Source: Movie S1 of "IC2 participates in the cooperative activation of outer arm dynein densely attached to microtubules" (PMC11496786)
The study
The authors work with a Chlamydomonas reinhardtii strain called 214, which carries a point mutation (E279K) in the gene for IC2, an intermediate chain of outer-arm dynein, and study ciliary motility and dynein activity in it. Outer-arm and inner-arm dyneins are the motors that drive flagellar beating.

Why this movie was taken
It shows live cells of the double mutant ida4; 214, without any added gene. The ida4 mutation removes inner-arm dyneins a, c and d. It is paired with a second movie of the same double mutant transformed with the wild-type IC2 gene. Single panel, apparently dark-field microscopy recorded with a video camera (the method given for motility assessment, at 25°C); no fluorescent marker is used, so brightness is scattered light and colours report no label. Scale bar 10 µm. Frame interval and total duration are not stated, and no clock is printed. The genotype is taken from the caption and file order; no label in the frames confirms it.

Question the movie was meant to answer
What, if any, movement do the cells and their flagella show in this double mutant?

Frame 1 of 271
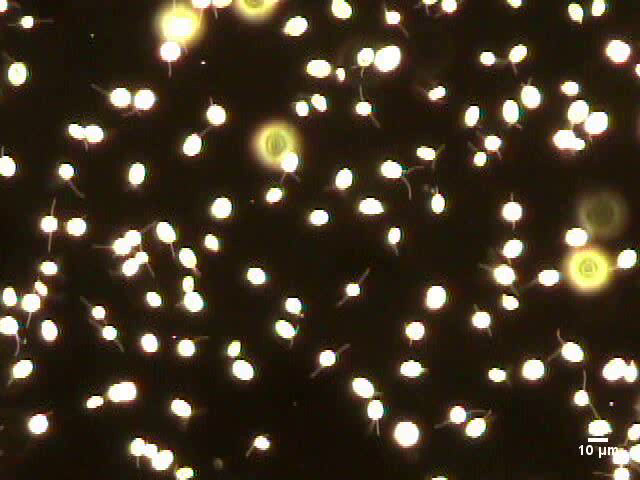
These are *Chlamydomonas* cells, green algae that normally swim by pulling two front flagella, each about 10 µm long, through a breaststroke at roughly 50-60 beats per second. Inside each flagellum, dyneins anchored on one doublet microtubule use ATP to push against the next, and controlled sliding becomes bending. Outer arms supply much of the power and beat frequency, while inner arms mainly shape the bend. Here ida4 removes inner arms a, c and d, and the 214 mutation alters IC2, an intermediate chain at the base of the outer arm that helps dock and regulate the motor. In other work, ida4 cells with normal outer arms still swim, whereas losing outer arms as well leaves flagella paralysed. The movie therefore asks whether outer arms carrying mutant IC2 can still drive a beat with so few inner arms.

The cells have assembled flagella: many bodies bear one or two thin, well-defined processes about a body length long, some pointing in opposite directions, so any immobility would not simply mean missing flagella. Their straight or gently curved outlines are sharp, where fast beating would probably blur them at video rate. That hints at stalled or very slow flagella, but one frame cannot show whether they move. Cells with no visible flagella may simply hold them out of focus or hidden by body glare.

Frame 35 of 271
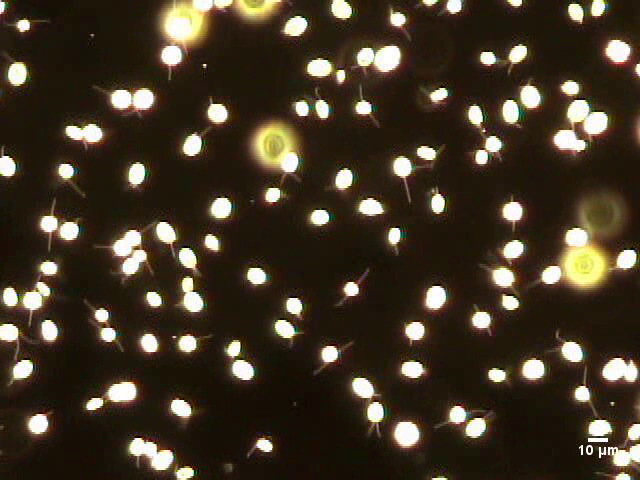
The double mutant cells are not swimming: almost every cell stays within about a body width of where it began, and most flagella keep the same pose and sharp outline. This strengthens the impression of stalled flagella and suggests that the outer arms with mutant IC2 cannot sustain a beat when inner arms a, c and d are missing.

Not everything is frozen, however. One cell near the centre turns and shifts several micrometres while its hooked flagellum gradually becomes straighter, and a few others rock or creep in different directions, so stage drift alone does not explain it. The straightening unfolds over many frames without a repeating stroke. Weak, uncoordinated dynein sliding could cause it, but so could elastic recoil, fluid pushing on a passive flagellum, or rotation that changes our view of the curve. Slow residual bending is therefore possible, but complete paralysis of every flagellum is not established.

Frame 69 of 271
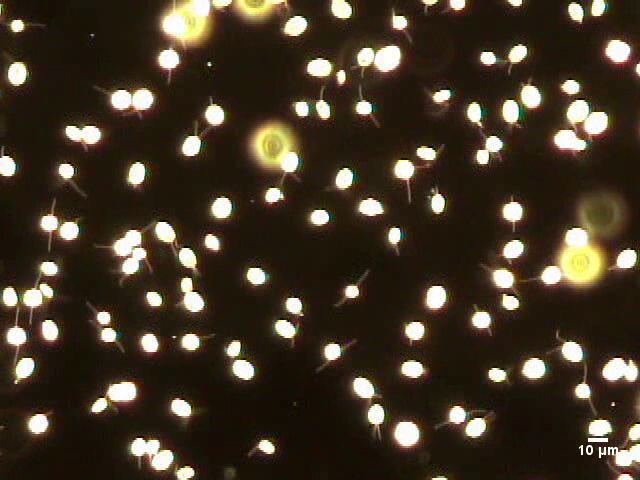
The double mutant still shows no swimming, and most flagella hold the same sharp pose they had earlier. The central cell's straightened flagellum has not curled back, so its earlier change was not part of a visible repeating stroke.

The clearest exception is a cell at the left margin. Its flagella sweep from one curved to the side and one trailing to a nearly straight, opposed pair while the body shifts about 4 µm. Most of this happens early, by about frame 52; then the pose largely holds. A brief bout of dynein-driven bending could do this, perhaps from the remaining inner arms or weakly active outer arms, but without a return stroke it is not a beat. Body rotation, or a flagellum coming free from a surface or neighbour, could look similar.

A few other cells shift a few micrometres in different directions, probably through local flow or contact. The motors therefore seem unable to sustain alternating bends, though some may retain force.

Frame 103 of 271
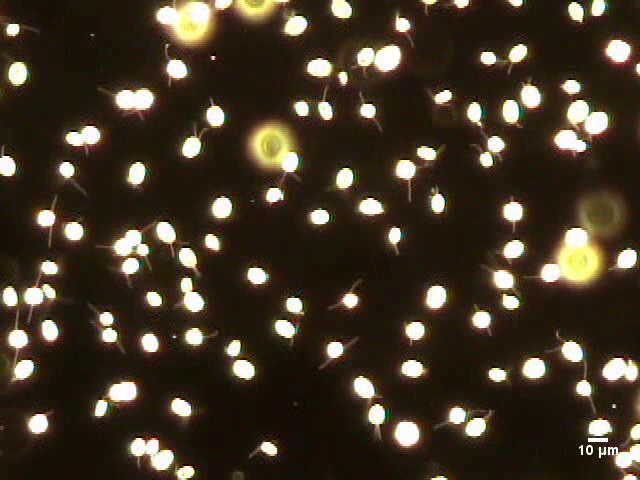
The double mutant population remains stalled: no cell swims away, and most flagella keep their sharp, fixed shapes. The surviving motors still produce no visible repeating stroke.

The largest displacement is in a cell just below the cluster near the upper left. It stays nearly still until about frame 86, then moves roughly 6-7 µm away from the cluster over the next dozen frames, and a hooked flagellum appears on the side it has left. A brief push by this flagellum is possible, but release from a neighbour followed by body rotation could also move the cell and reveal the hook.

The small central cell creeps about 5 µm, and its nearly straight, opposed flagella now meet at a clear angle. Slow dynein-driven sliding could bend them near their bases, but drag or a tilted view could do the same. Two neighbours at the left drift apart while one keeps its opposed flagella extended, so displacement alone is poor evidence of motor activity here.

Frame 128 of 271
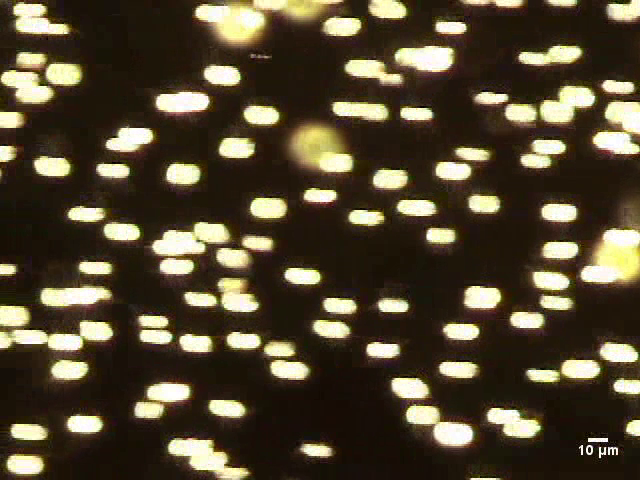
Until about frame 124 the double mutant stays stalled: no cell swims and most flagella keep their pose. A stage jolt carries the whole population about 5 µm and back between frames 113 and 120, and no bout of beating follows it. The common displacement at frame 128 is a second, larger stage movement, since every body, out-of-focus cells included, smears in the same direction by a similar amount. That smearing also hides the flagella, so their disappearance says nothing about shedding or motion.

The clearest change before this shift is in the left-side cell that had kept an opposed pair of flagella. Relative to its neighbours, its body moves about 4.5 µm between frames 103 and 120, slowly at first and then about 3 µm during frames 112-117, within the jolt. Its flagella stay almost where they were while the body leaves them, so they end up on the trailing side with the lower one sharply kinked near its base, and that pose then roughly holds. This fits a body pulled or pivoting away from flagella stuck to the glass better than flagella pushing the body, although slow dynein sliding near the base cannot be excluded for the earlier creep. No return stroke follows, so this is not a beat.

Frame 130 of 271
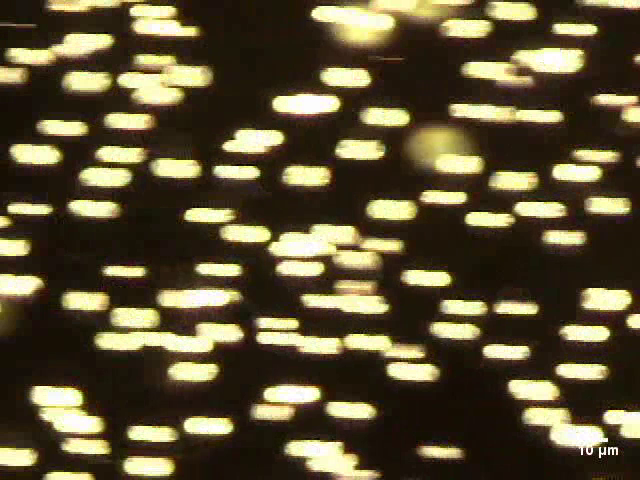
The double mutant cells show no sign of swimming in this interval; the stage is carrying them. Neighbouring cells and clusters keep their spacing while the whole population is displaced by roughly 60 µm in two frames. A strongly out-of-focus cell moves just as far as the in-focus cell beside it, which fits stage travel better than flow, since flow would usually carry cells at different depths at different speeds.

The cell bodies are drawn out further than at frame 128 because the stage is moving faster, so their elongation is not a change in cell shape. A vigorous swimmer would probably leave a streak of different length or angle, and none stands out, including among the cells newly entering view. That agrees weakly with the earlier stalled behaviour, but two smeared frames cannot exclude slow creeping. The flagella remain unresolved, so residual bending by the surviving dyneins cannot be judged until the stage stops.

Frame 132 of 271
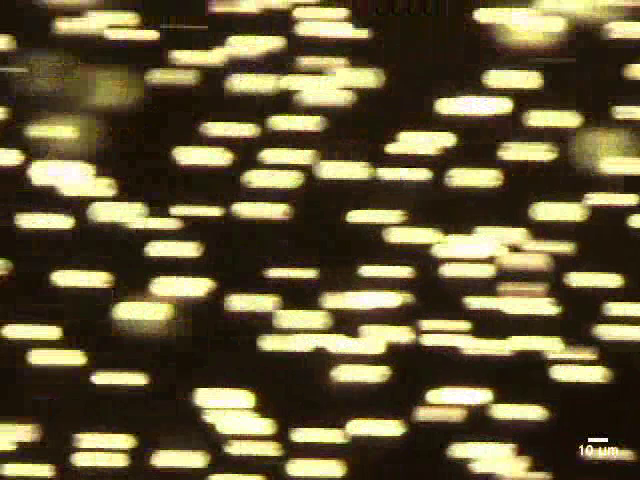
The double mutant cells still show no swimming of their own; the stage carries the whole population about 85 µm in two frames, a little faster than before, which explains the longer smears. Against that shared motion, the cells I could follow keep their spacing to within roughly 1 µm, including the central cluster, the isolated cells around it and the strongly out-of-focus cell at another depth.

The best yardstick is the paired movie, where the swimmers among cells given wild-type IC2 advance about 0.6-1.5 µm per frame. If both movies share a frame rate, which is not stated, the faster of them would have moved 2-3 µm relative to their neighbours here. No followed cell does so, and the new cells entering view leave streaks of similar length and angle. The lack of vigorous propulsion therefore probably extends beyond the first field, although slower swimming or creeping would escape so short a test. The flagella remain smeared out, so this says nothing new about residual bending by outer arms carrying mutant IC2.

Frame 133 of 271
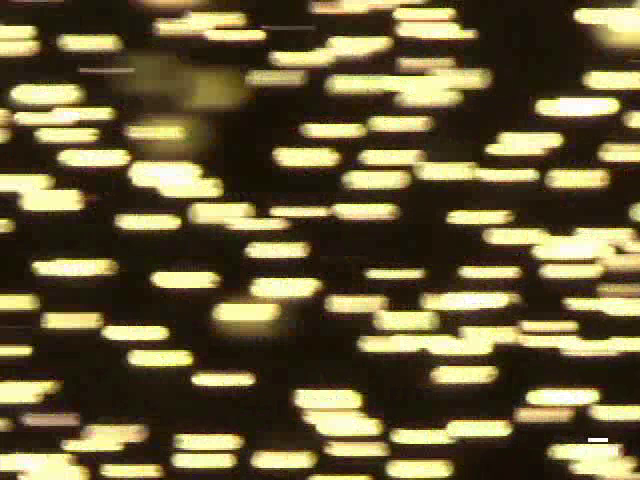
The double mutant cells still show no propulsion of their own. The stage carries every cell I could follow about 52 µm in this single frame, faster than the roughly 42 µm per frame before, which accounts for the slightly longer smears. Against that shared travel, most individual cells, touching groups and strongly out-of-focus cells keep their relative positions to within about 1 µm, so none is swimming fast.

Among the cells newly entering view, one leaves a longer streak than most. An already-followed bright cell that is not swimming leaves one just as long, so a large body or two cells in contact would explain it, and it is not good evidence of a swimmer.

One frame interval is too short to detect creeping, or even swimming at the pace of the rescued cells in the paired movie, which cover only about 0.6-1.5 µm per frame. The flagella are also still smeared out, so whether outer arms with mutant IC2 retain weak bending force must wait until the stage stops.

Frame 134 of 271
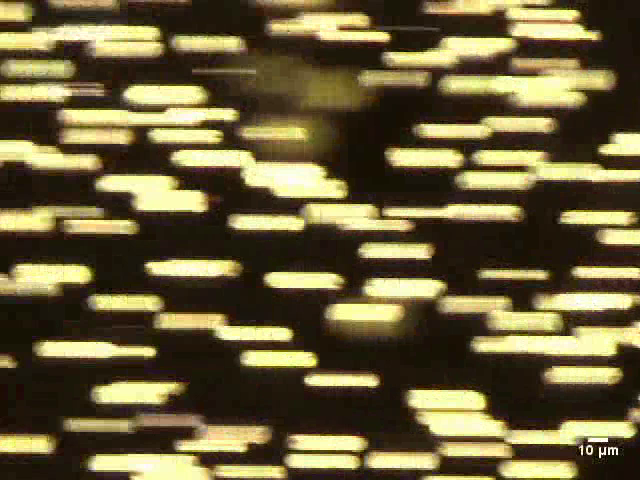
The double mutant cells still show no clear propulsion of their own; the stage now carries the population about 60 µm in one frame, faster than the 52 µm before, and the bodies smear correspondingly longer. Most of the cells I could follow, whether isolated, touching or strongly out of focus, travel the same distance in the same direction to within about 1 µm, so none is swimming fast against or along the shared motion, though a slow swimmer would not stand out in one frame.

This extends the earlier observation without adding a new kind of evidence. Touching cells stay together despite the rapid travel, as expected if the fluid and cells ride with the slide, but this does not show whether they are stuck to the glass or simply inactive. The flagella remain unresolved, so weak bending by the remaining inner arms or by outer arms carrying mutant IC2 cannot be judged here.

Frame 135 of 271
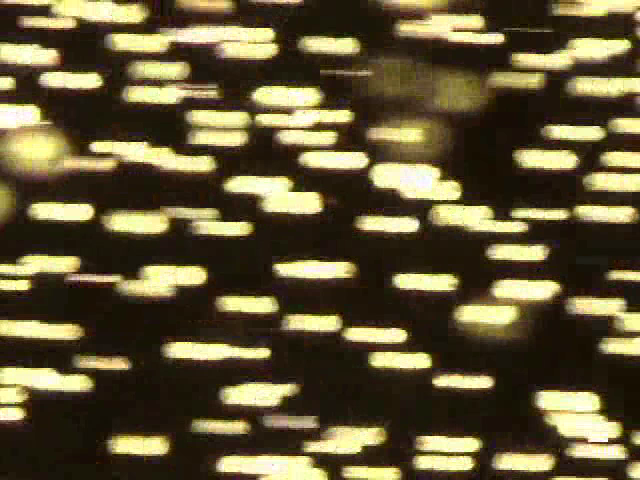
The double mutant cells still show no propulsion of their own, and the stage remains the only visible source of movement. It carries the population about 61 µm in this frame, much as before, but the body smears are now roughly 7 µm shorter, so the stage has probably begun to slow during the exposure. The cells are not changing shape.

Isolated cells, touching groups and the out-of-focus cell beside an in-focus neighbour all travel together to within about 1 µm. No followed cell outruns or lags the rest, as a vigorous swimmer might, and the newly entering in-focus cells leave similar, parallel streaks. That weakly extends the lack of swimming to another part of the sample. One interval is too brief to exclude creeping, and the flagella are still unresolved, so weak bending by inner arms or by outer arms carrying mutant IC2 cannot yet be assessed.

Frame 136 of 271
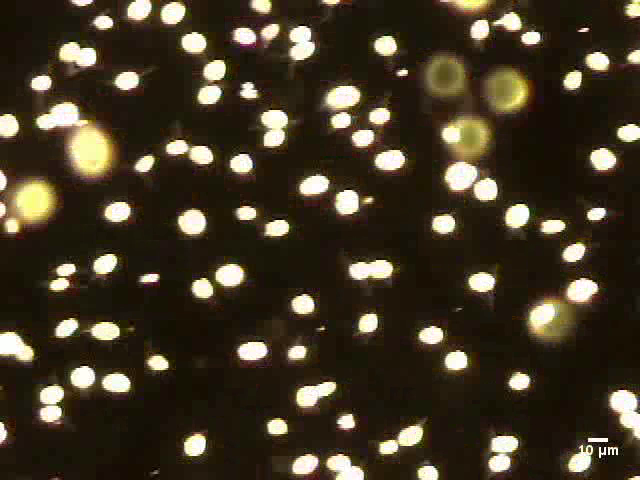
The double mutant cells come nearly to rest as the stage brakes, and none visibly swims on. The cells I could follow, whether isolated, touching or strongly out of focus, travel about 28 µm in this frame, less than half the previous step, and most keep their spacing to within about 1 µm. Their bodies return to compact ovals, only slightly drawn out, confirming that the elongation was motion smear. One of the longer smears resolves into two touching cells, which supports cell contact rather than swimming as a reason for unusual streak length.

The population now in view is largely new, so it offers a second sample for testing paralysis. A few cells already show faint processes, probably flagella, but most are unresolved. Compression just after the fast movement could suppress such dim structures, so neither flagellar loss nor rapid beating can be inferred until the image settles.

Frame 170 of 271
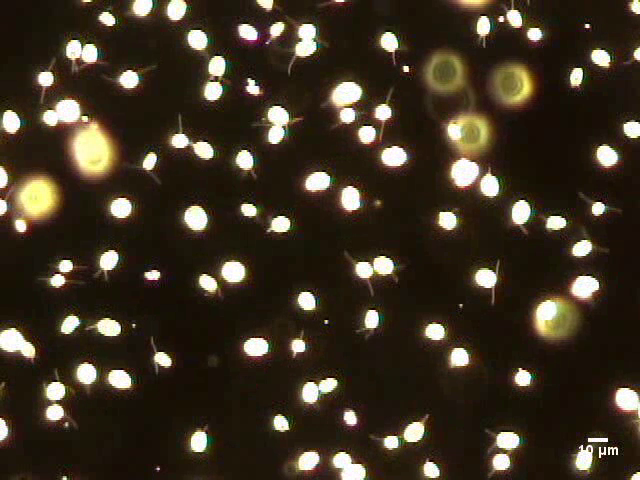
The double mutant cells in this second area are just as stalled as those in the first. Once the stage settles, by about frame 142, many bodies show one or two sharp flagella, so their earlier absence was motion and compression rather than shedding or rapid beating. From then to frame 170 most flagella hold their poses, whether straight and opposed, angled or curved, and no cell swims off. One exception lies in a touching pair near the upper edge, where a nearly straight flagellum slowly gains a bend toward its tip between about frames 157 and 170. A few bodies shift by 2-3 µm at most, with no stroke to account for it.

Many independent cells keeping fixed poses over this stretch argues against a fast beat sampled at unlucky moments, since each flagellum should then be caught in different positions. Probably the outer arms with mutant IC2 and the remaining inner arms generate too little coordinated sliding to bend the axoneme repeatedly. Faint curved processes among out-of-focus cells, probably flagella, also stay put, so the stillness is not limited to one focal plane, although adhesion to another surface remains possible.

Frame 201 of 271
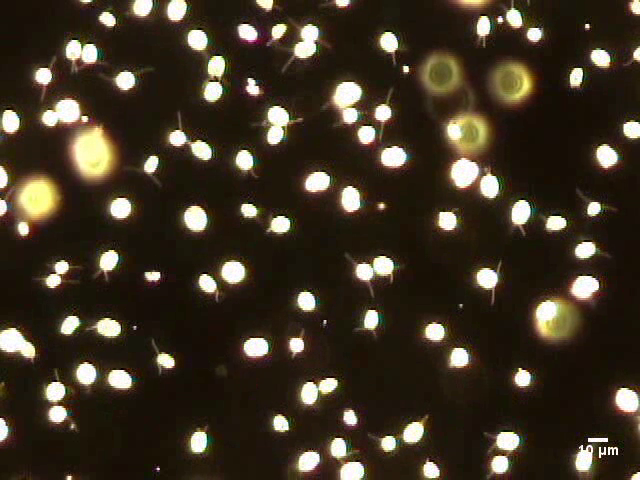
The double mutant cells in this second area remain stalled. None swims away, and most flagella I could follow, including opposed pairs and single straight ones, keep their poses and sharp outlines. The longer stretch strengthens the case that the outer arms with mutant IC2 and the remaining inner arms cannot sustain a beat.

Small movements persist. Near the lower edge, a cell separates from its touching neighbour and shifts about 6-7 µm, while the neighbour stays put. Several others creep about 2 µm in different directions, so stage drift alone cannot explain it. In the touching pair near the upper edge, the flagellum that had gained a bend by frame 170 straightens again by about frame 186 and settles at a slightly different angle. One bend thus came and went over roughly 30 frames and was not repeated, far too slow and solitary for a beat. Residual dynein sliding could do this, but so could elastic recoil, local flow or slight body rotation. As in the first area, propulsion and repeated bending are lost, whereas complete absence of dynein force remains unproven.

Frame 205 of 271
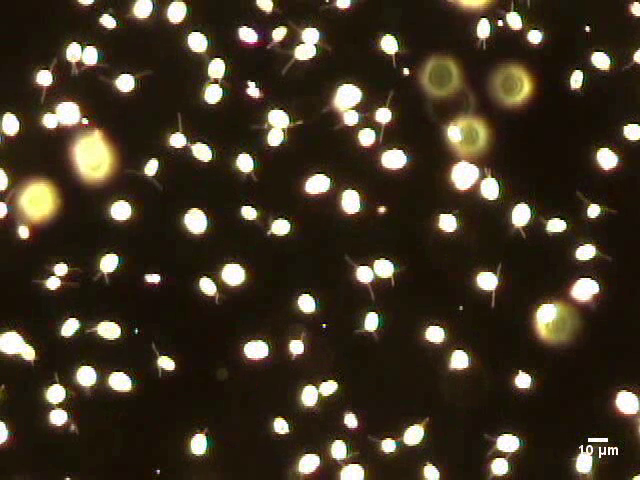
The double mutant cells do nothing visible of their own here; the slide or stage shifts them. The whole population moves together by about 5 µm by frame 204, then most of the way back by frame 205, leaving a net offset of only 1-2 µm. In-focus cells, touching pairs and strongly out-of-focus cells share this excursion and keep their spacing to within about 1 µm, so it is not creeping or a stroke.

The flagella ride along in the same poses: opposed pairs stay extended, and angled or hooked ones keep their shapes, with no repeated bending during or just after the jolt. Fluid and cells probably move together, so the disturbance imposes little drag on the flagella and is a poor test of whether an external push could trigger bending. The interval agrees with the earlier failure to beat but adds little about any residual force from outer arms with mutant IC2 or the remaining inner arms.

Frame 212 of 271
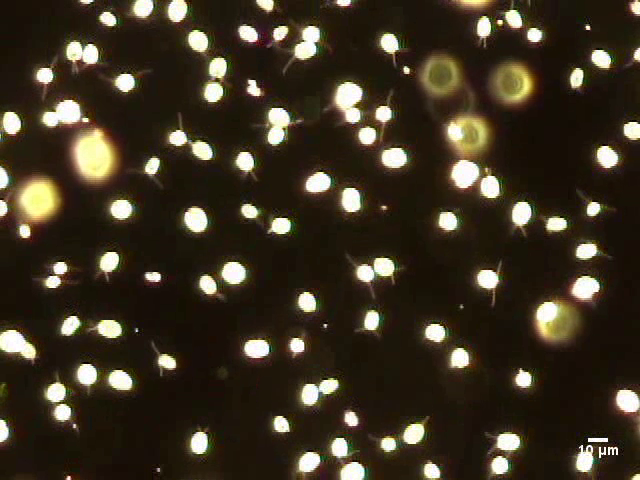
The double mutant cells remain stalled over these few frames. None swims away, and the clearest flagella, including straight, opposed and curved ones, keep their poses and sharp outlines after the jolt. The population shares a residual drift of less than 1 µm, so the disturbance was not followed by any visible bout of beating.

The main exception is the lower cell of a close pair near the lower left. It creeps about 3 µm relative to the rest, partly toward its almost stationary neighbour, in small steps across the interval. No stroking flagellum can be seen on it, so local flow, adhesion between the cells or a tethered flagellum could explain the movement as well as weak dynein force. Such isolated creeping fits the earlier picture: without inner arms a, c and d, outer arms carrying mutant IC2 apparently cannot sustain a beat, although residual sliding force remains untested.

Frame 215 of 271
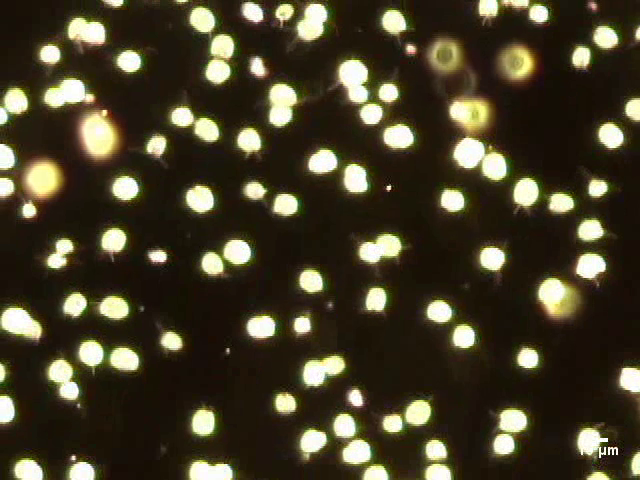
The double mutant cells are still not swimming; the slide or stage carries them while the focus moves off their plane. Isolated cells, touching pairs and cells at another depth all travel about 11 µm together over three frames, at a fairly even pace, and keep their spacing to within about 1 µm.

Most previously sharp bodies look larger and their flagella fade, while several previously defocused cells become more compact. That opposite change means the focal plane is moving toward those cells, so the first group is neither swelling nor shedding its flagella. Nor does the fading suggest fast beating: where flagella remain visible, as on the cell with two splayed flagella left of centre, they keep their pose as they dim.

The interval adds little about dynein force, but the new focus could show whether cells at the other depth are equally stalled, a useful check against adhesion to one surface.

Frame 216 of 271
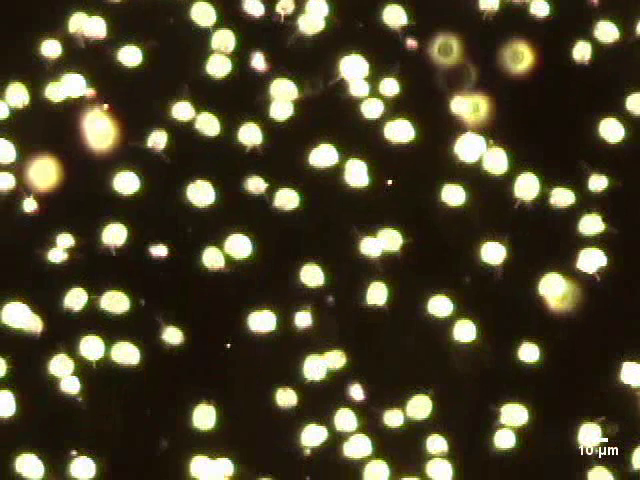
The double mutant cells show no movement of their own in this single frame. The slide or stage carries them all about 3 µm, in the same direction as in the preceding frames and slightly more slowly. Isolated cells, touching pairs and the strongly defocused cells make the same step and keep their spacing to within about 1 µm, so none is swimming fast or being left behind by a local push.

The flagella that can still be made out, such as the short straight one on a cell at the left and the splayed pair on the cell above it, keep their poses but look slightly fainter. Defocus and motion smear would explain that fading better than renewed beating, which should change their angles. The cells at the other depth are still too blurred to show flagella, so their activity remains untested. One frame adds little about whether outer arms with mutant IC2 retain weak force.

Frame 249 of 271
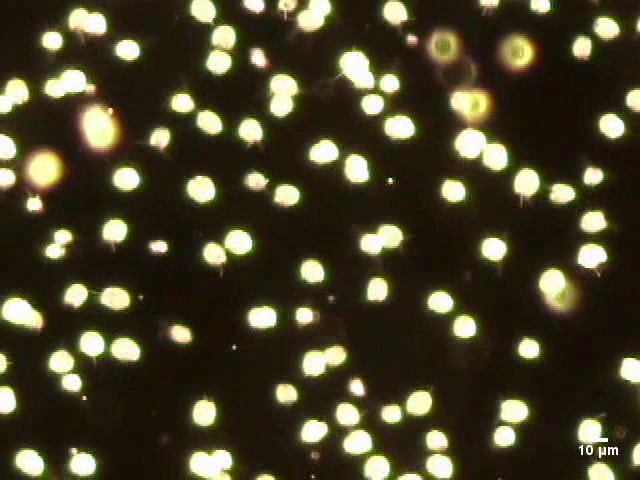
The double mutant cells remain stalled while the focus moves away from their plane and begins to return. Their bodies broaden and their flagella become hard to see through about frame 243, and by frame 249 the bodies are narrowing again. A few flagella are resolved by then, including the short straight one on a left-side cell, and these return in much the same pose, while most are still blurred. That retained shape fits an idle axoneme better than a beating one, though nothing can be said about bending while the flagella were blurred.

A few cells did shift against their neighbours. One, left of centre near the lower third, moved about 4 µm, mostly by frame 229, away from the side where its splayed flagella had extended; those flagella are no longer clear. A weak dynein-driven push is possible, but release of a tether, rotation or local flow is equally plausible without a visible stroke. The cells at the other depth became more compact without resolving flagella, so adhesion to one surface as a cause of the stillness remains untested.

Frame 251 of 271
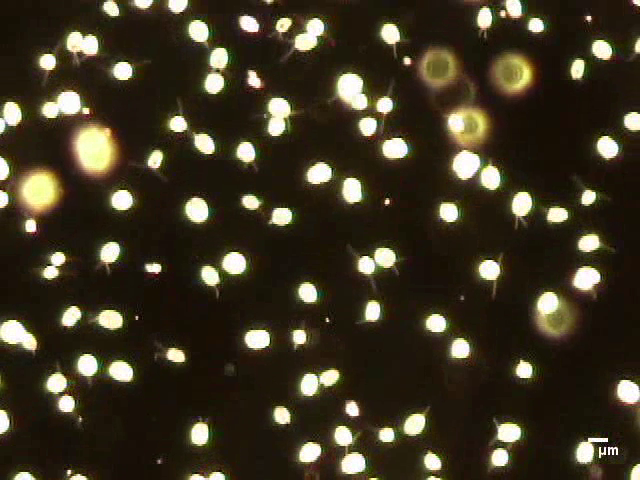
The double mutant cells still show no swimming: the slide or stage carries the population about 11 µm, slowly in the first frame and roughly twice as fast in the second. The cells I could follow keep their spacing to within about 1 µm.

Focus meanwhile settles on their plane, making the bodies compact and revealing many thin flagella that were still blurred at frame 249. Flagella missing during the focus excursion were therefore mostly hidden, not shed or beating too fast to see. They include straight pairs pointing to opposite sides of a cell and curved or splayed ones. The flagellum below the left-hand cell of a close pair keeps its angle as it sharpens, and one left-side cell's apparently single process resolves into two.

Well-assembled flagella lying still fit a motor defect: outer arms with mutant IC2 apparently cannot sustain bending without inner arms a, c and d. Two frames cannot exclude slow residual bending.

